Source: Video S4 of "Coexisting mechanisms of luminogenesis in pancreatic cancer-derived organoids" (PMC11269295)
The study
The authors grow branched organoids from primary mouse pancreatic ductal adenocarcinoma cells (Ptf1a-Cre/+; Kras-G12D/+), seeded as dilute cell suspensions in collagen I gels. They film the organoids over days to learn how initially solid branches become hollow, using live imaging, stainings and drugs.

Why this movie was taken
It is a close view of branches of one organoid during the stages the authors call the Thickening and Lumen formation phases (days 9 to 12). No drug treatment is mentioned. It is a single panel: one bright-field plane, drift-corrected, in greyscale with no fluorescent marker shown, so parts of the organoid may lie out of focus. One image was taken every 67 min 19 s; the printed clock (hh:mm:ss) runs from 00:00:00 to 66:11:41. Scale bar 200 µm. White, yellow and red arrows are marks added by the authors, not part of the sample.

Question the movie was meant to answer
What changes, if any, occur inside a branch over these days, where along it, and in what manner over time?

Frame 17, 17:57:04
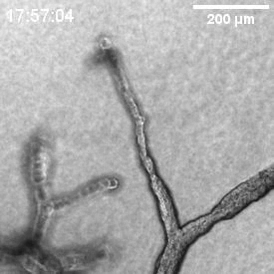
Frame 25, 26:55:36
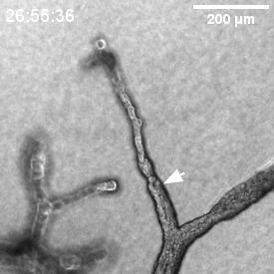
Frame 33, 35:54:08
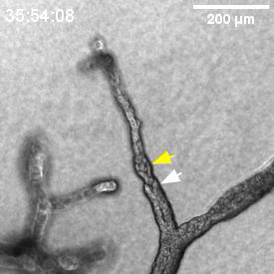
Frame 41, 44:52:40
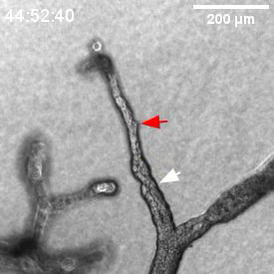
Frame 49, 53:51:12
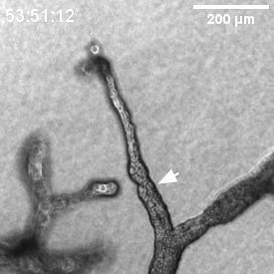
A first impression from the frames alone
The slender arm bows toward the neighbouring side-branch tip and the gap between them shrinks. Seen: the arm runs nearly straight from fork to tip early, but by the end the bulb region lies clearly to the side-branch side of that line, by roughly 30 µm by eye. The lateral gap to the side-branch tip falls from very roughly 85 µm to a few tens of µm, partly because both structures thicken. Bowing relative to the arm's own ends cannot come from translation or drift correction. Inference: cells in the two branches may pull on shared collagen and draw each other in, or the arm may buckle as it shortens. The notch and the most active sites lie almost opposite the side-branch tip, so local matrix tension could influence where spaces form. The two may be at different depths.

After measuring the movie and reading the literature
Arm drifts toward neighbour as surrounding gel contracts
A slender tumour-organoid arm comes closer to a neighbouring branch tip and bends slightly, but both ends of the arm and the background texture beyond it move the same way, so this looks like the known general contraction of organoid and gel more than a local pull between two branches.

Collagen, depth and cutting data do not exist for this movie, so the cause of the movement cannot be tested directly; what follows is one arm in one movie.

The reader saw a slender arm bow toward the tip of a neighbouring side-branch while the gap shrank, and proposed that the branches pull on shared collagen and might thereby influence where cavities form.

The narrowing is real: the gap falls from 91 µm (67 µm at frame 17) to 29 µm. The bow is real but small. Relative to the arm's own ends, the bulb region moves from 4 to 13 µm off the line, in both edges, with 0.5 µm frame noise. That is a third of the claimed 30 µm. Nor was the arm straight at first: its upper part was bent 12-14 µm the other way and straightened.

The mutual-pull reading fares badly on three comparisons. The facing tip does not come forward; it drifts 11 µm away. The arm moves sideways nearly as one piece: 47 µm at its tip, 48 µm at the bulb, 33 µm at the fork. And the background beyond the arm moves as well: every tracked window, 88 to 111 of them by lag, goes left, by about 55 µm at the upper right and 29-33 µm in the gap. Synthetic still texture gave no motion and synthetic moving texture read about a third too low, so the tracker does not invent or inflate the shift. A local pull should fade with distance. One caution: no clean window lies directly behind the arm at the facing tip's height, and earlier, cruder tracking gave smaller and less even values.

The better reading is contraction of organoid and gel. Source Methods define this phase by retracting branches, in gels detached from the plate, and Figure 1A shows another branch retracting. The group's earlier bead study reports a large contractile field around the entire organoid after day 9. In Video S3, two parallel tips approach from 169 to 88 µm, and 21 of 32 tracked features move inward, but 7 move outward and 4 stay; mistracks, branch parts and swelling blur that count. It is weak support. Videos S1 and S2 gave no clean test.

The upper arm and side tip sharpen two- to three-fold while the lower arm blurs slightly, so the branches began at different depths and gel tilt may add apparent motion. That the texture is collagen, and that cells pull it, are inferences. Slight tension across the gap or mild buckling could account for some of the 10 µm bow. The link to cavity position is one untested coincidence.

The paper shows the arm in Figure 2H but never discusses its approach. The likely cause is already published, so I rate this low.

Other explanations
Local mutual pulling by facing branches. For: closest point is almost opposite the bulb, bow points that way, matrix in the gap converges. Against: the facing tip recedes 11 µm; far-side texture moves at least as much as the arm, with no decay; arm ends not opposite the tip move 33-47 µm. About 8% as main cause; a share of the ~10 µm bow is not excluded.
Axial buckling of a shortening arm. For: shortening and bow occur together. Against: the upper bend straightens meanwhile. About 10% for the bow.
Uneven thickening or bulb inflation: contributes, but both edges shift the same way, so not the whole bow.
Gel tilt, refocusing or drift correction: translation is excluded; tilt or 3D rotation of a detached gel could supply part of the in-plane motion; about 15% as a substantial part.
Tension choosing where microlumens form: untested; one coincidence in one arm.

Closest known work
PMC9445099 (opened), nearest: same lab, PDAC organoids and collagen; after day 9 contractile motion across the entire organoid, large contractile bead field, aligned fibres in front of branches, plastic collagen cages. Same: phase and converging matrix. Left as new: only that one arm moved sideways and bowed ~10 µm near another tip, a detail of that contraction.
PMC8115695 (opened): mammary organoid branches under tension; whole branch relaxes toward the body after collagen is cut. Differs: axial, single branches.
PMC11244807 (opened): model, and cited experiments, on dense tethers joining contracting clusters, the reader's mechanism. Differs: no branches or lumens.
PMC11069407 (not opened, abstract only): far-field collagen drawn toward spheroids.

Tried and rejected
Affine fit on masked background: 17 windows, all at upper right, extrapolation discarded. Halo-threshold gap: non-monotonic, replaced by half-depth edges. Fixed-window texture map: windows include the arm; replaced by structure-free moving patches, then by subpixel tracking with synthetic controls. Bootstrap interval on convergence is too narrow because windows overlap, so it is not relied on. Two hand-picked specks in Video S3 replaced by 32 automatic tracks, which are less clean. A check stopped on a library error after the landmark tracks. Searches on branch attraction and bending found no direct match.

